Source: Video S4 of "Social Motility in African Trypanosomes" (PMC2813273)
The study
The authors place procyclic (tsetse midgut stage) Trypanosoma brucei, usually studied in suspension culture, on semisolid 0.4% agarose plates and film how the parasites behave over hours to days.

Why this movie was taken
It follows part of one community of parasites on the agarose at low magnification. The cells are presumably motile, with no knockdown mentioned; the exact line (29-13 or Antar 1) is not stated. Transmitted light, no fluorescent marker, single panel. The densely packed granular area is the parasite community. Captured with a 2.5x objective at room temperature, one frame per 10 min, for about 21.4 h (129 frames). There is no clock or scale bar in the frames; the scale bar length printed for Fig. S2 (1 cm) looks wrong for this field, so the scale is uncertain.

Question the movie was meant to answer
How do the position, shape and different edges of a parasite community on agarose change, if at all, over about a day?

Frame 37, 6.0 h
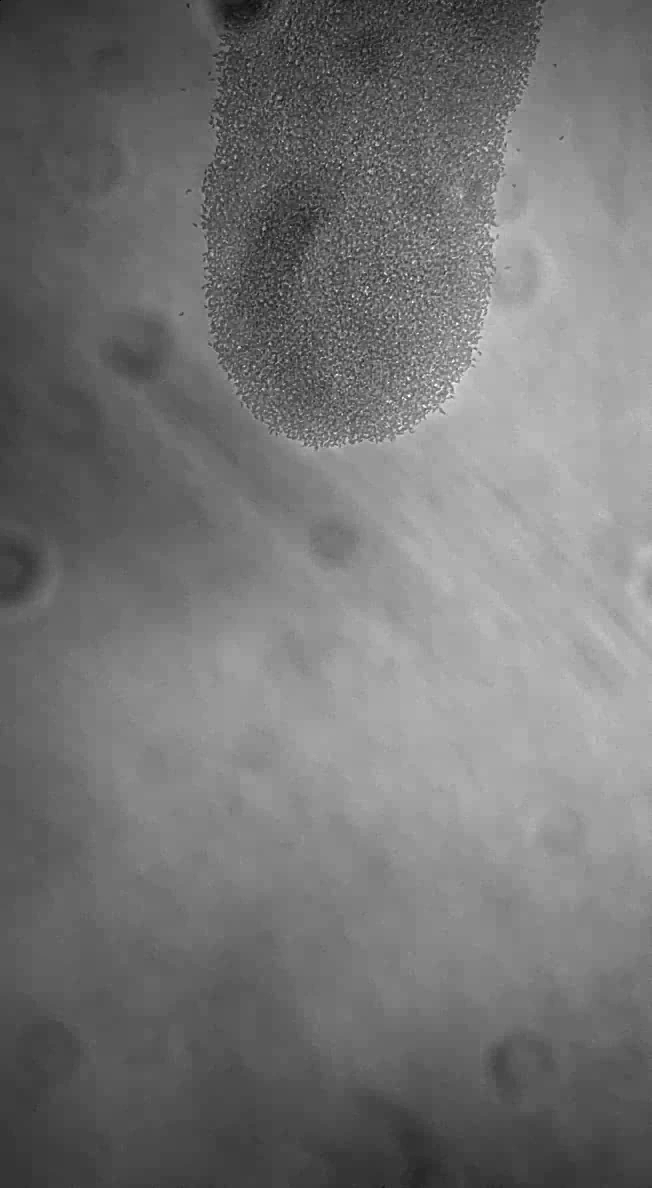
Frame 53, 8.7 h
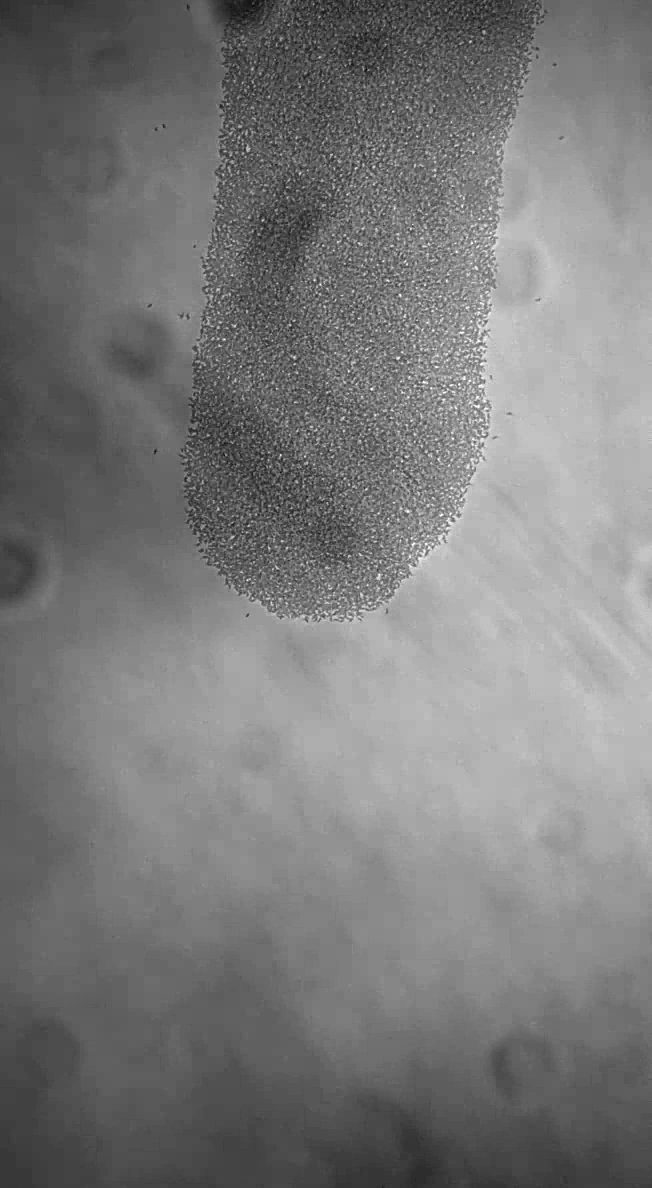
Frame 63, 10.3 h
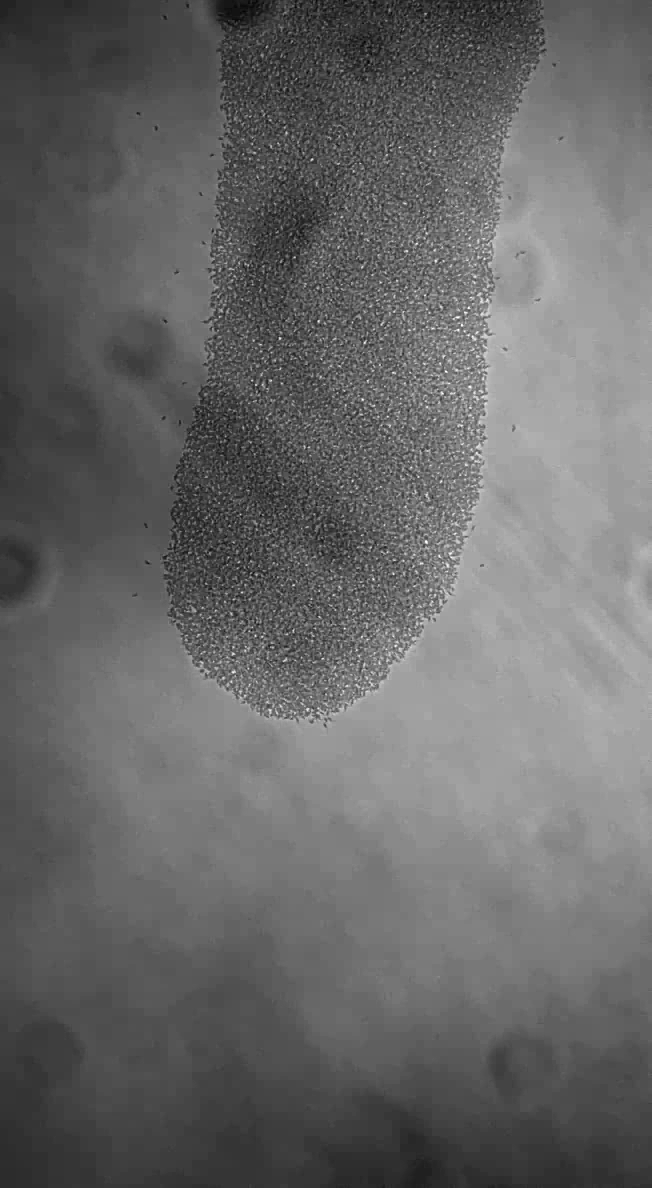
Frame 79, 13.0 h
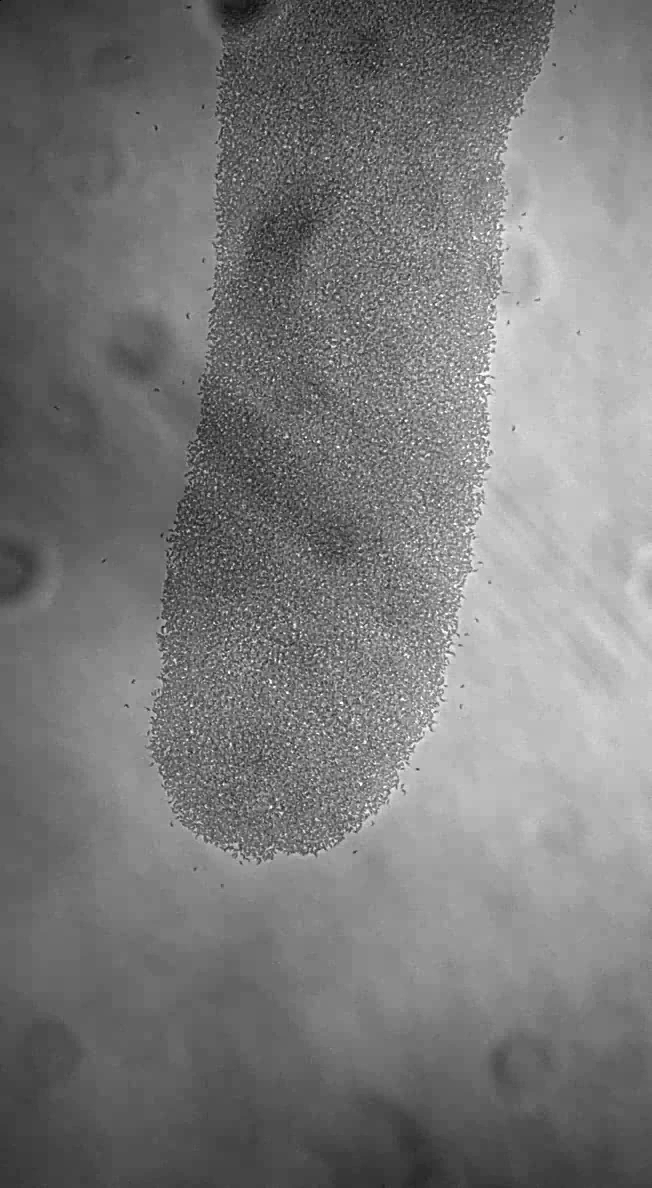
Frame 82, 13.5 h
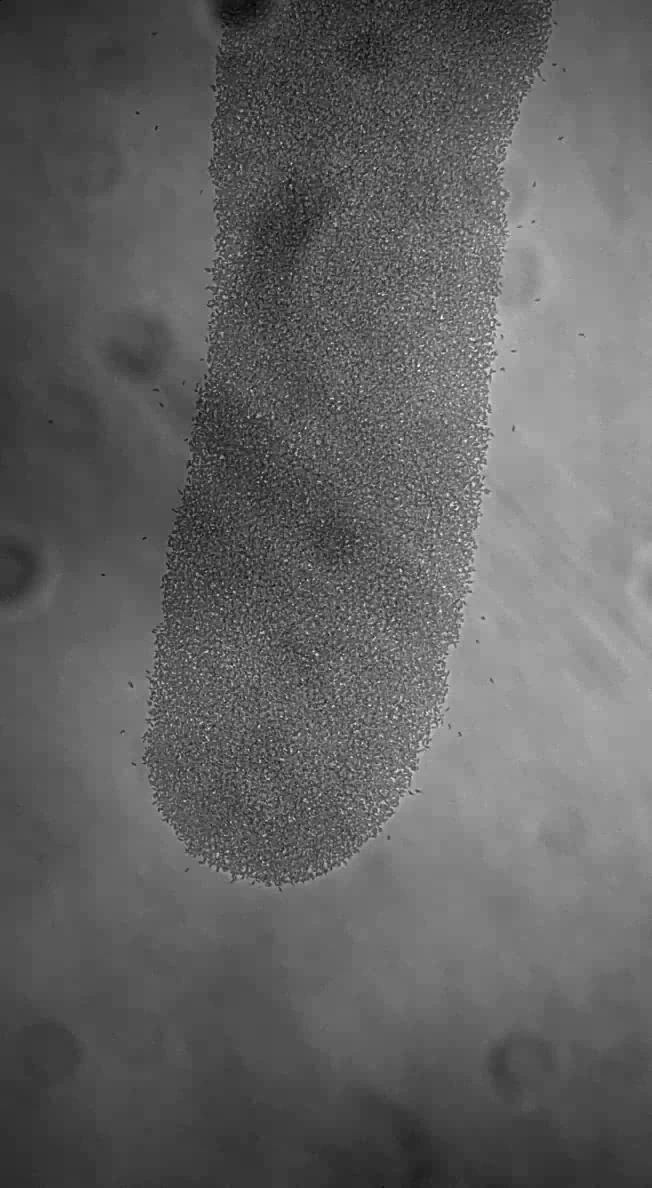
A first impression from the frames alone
The tip slows by more than half while the area gained per hour falls much less. Seen: forward tip speed drops from about 7 to 8 cell lengths per hour to 3 or 4. Rough widths and lengths from the contact sheets suggest that the column's areal gain falls only by roughly a fifth, because from about 13-14 h the right flank, the left flank and the head's sides take up more of the gain. Inference: the community may not simply be running down. A fairly steady output may be redirected from the tip to the margins, or falling import may be offset by division in an ever larger column. The notes treated slowing and widening as parallel events. A near-conserved areal rate would be a stronger, testable rule, and it would mean that tip speed alone misreports colony vigour.

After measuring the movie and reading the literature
Parasite column widens as its tip slows
In the one finger-shaped trypanosome colony filmed, the tip slowed to about half speed over 21 hours, but the ground newly covered each hour fell only by about a fifth to a quarter, because the head and, after about 13 hours, the sides spread outwards.

This rests on one finger in one movie. Video S5, which might have been a second case, is a crop of the last 51 frames.

A dense finger of procyclic trypanosomes enters from above and crosses the field in 21 hours. The first reader thought that its tip slowed by more than half while area gained per hour fell by about a fifth. Measured over all frames, that is essentially right. Tip speed falls from 70 to 33 px/h between 1-4 h and 18-20.7 h, and area rate from 20,500 to 15,300 px2/h, with little dependence on segmentation settings. Within the reader's frames the late/early ratios are 0.55 for the tip and 0.83 for area, so there the tip loses slightly under half. Drift, clipping and thinning do not explain the gap.

Two changes fill it. The head broadens, and the flanks, static or slightly receding until about 13 hours, then creep outwards and supply about a quarter of late gain. All seven measured rows widen; seven of seven right edges and six of seven left edges move out, the right more. Raw images show cells beyond the earlier outline. Texture spacing is unchanged and the late head is darker, so late area does not overstate material, though optical density carries some 8% calibration noise.

The mechanism is untested. No cell is tracked, the base is out of frame and division was not blocked. The one available test of redirection was weak: detrended front and flank gains correlate at r = -0.46 over 15 hourly steps, not significant. Area rate is also not conserved; it clearly decelerates. What can be excluded is narrow: steady inflow plus appreciable division throughout the column should accelerate, and the fit has no positive growth term, provided area tracks cell number. With the 24 h doubling reported on plates, inflow would have to fall about fourfold.

The paper describes a steady 2.3 um/min, constant proximal width and advance exclusively at the leading edge. Its figure shows only first and last frames. This movie departs from those statements in its second half, modestly for width.

The nearest work reports constant-speed fingers that later advance laterally to branch; others give whole-colony area, fluctuating tip speeds and a surface-limited model. In the passages read, none sets area rate beside tip speed for one finger. Slowing alone is ordinary; the split between tip, head and flanks is what remains new.

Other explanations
1. Falling import offset by division through the column (25%). For: reproduces the slowly falling total if doubling is 24-40 h. Against: flanks were static or receding before 13 h although the column was already large. Needed test, not possible here: division block or labelled cells; doubling at room temperature unknown.
2. Two unrelated trends (15%): tip slowing from drying, temperature or inhibition, and flank creep from wetting or loss of lateral repulsion. For: weak detrended coupling, one-sided widening strongest toward the base; room-temperature imaging. Against: the total stays rather smooth.
3. Ordinary fluctuation of finger speed (7%). Published tips vary 0-1 mm/h, so slowing alone is unremarkable; it does not explain the wider head and flanks.
4. Artefact (3%): exposure drift, halo, clipping or thinning. Disfavoured by three settings, raw overlay, unclipped edge and texture spacing. Frames 1-8, with saturated background early on, are left out of fits.

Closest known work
Nearest: PMC7426175 (opened, a check, keyword passages): unperturbed projections keep constant speed (about 0.1 cm/h) and uniform width early, and later advance from the lateral edge to form branches. Same: late lateral advance. Differs: branching, no halving of speed, no area.
PMC11653114 (opened): whole-colony area rises exponentially, doubling 23.6 h; circular then finger-only growth. Differs: whole colony, sparse times, no tip/flank split; this finger's visible area is near-linear and decelerating.
PMC7987620 (opened): single tips fluctuate 0-1 mm/h; troughs mostly static; no net influx of labelled cells at the tip over 15 min. Differs: no area rate or flank widening in passages read.
PMC13489481 (opened): agent model; area grows more slowly than population and seems surface-limited. No single-finger accounting found.
PMC4214818 (opened): 24 h doubling on plates. PMC8807625 (opened): tip and root cells differ; acid repulsion. Bacterial and thin-film swarming papers in checks not opened.
Left as new: area rate measured beside tip speed in one finger, with the late gain split between head and flanks.

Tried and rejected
First Otsu segmentation failed on early frames and caught loose cells; a heavier script gave no output; replaced by checks. Strict constancy of area rate: rejected. Exponential area growth: rejected, RMSE 22,300 versus 844 px2 for flux plus growth. Constant rate per perimeter: rejected. Thinning as source of late area: not seen. S5 as replicate: rejected, same pixels. Hour-scale front-flank trade-off: not significant. S1 areas: unreliable, not used.

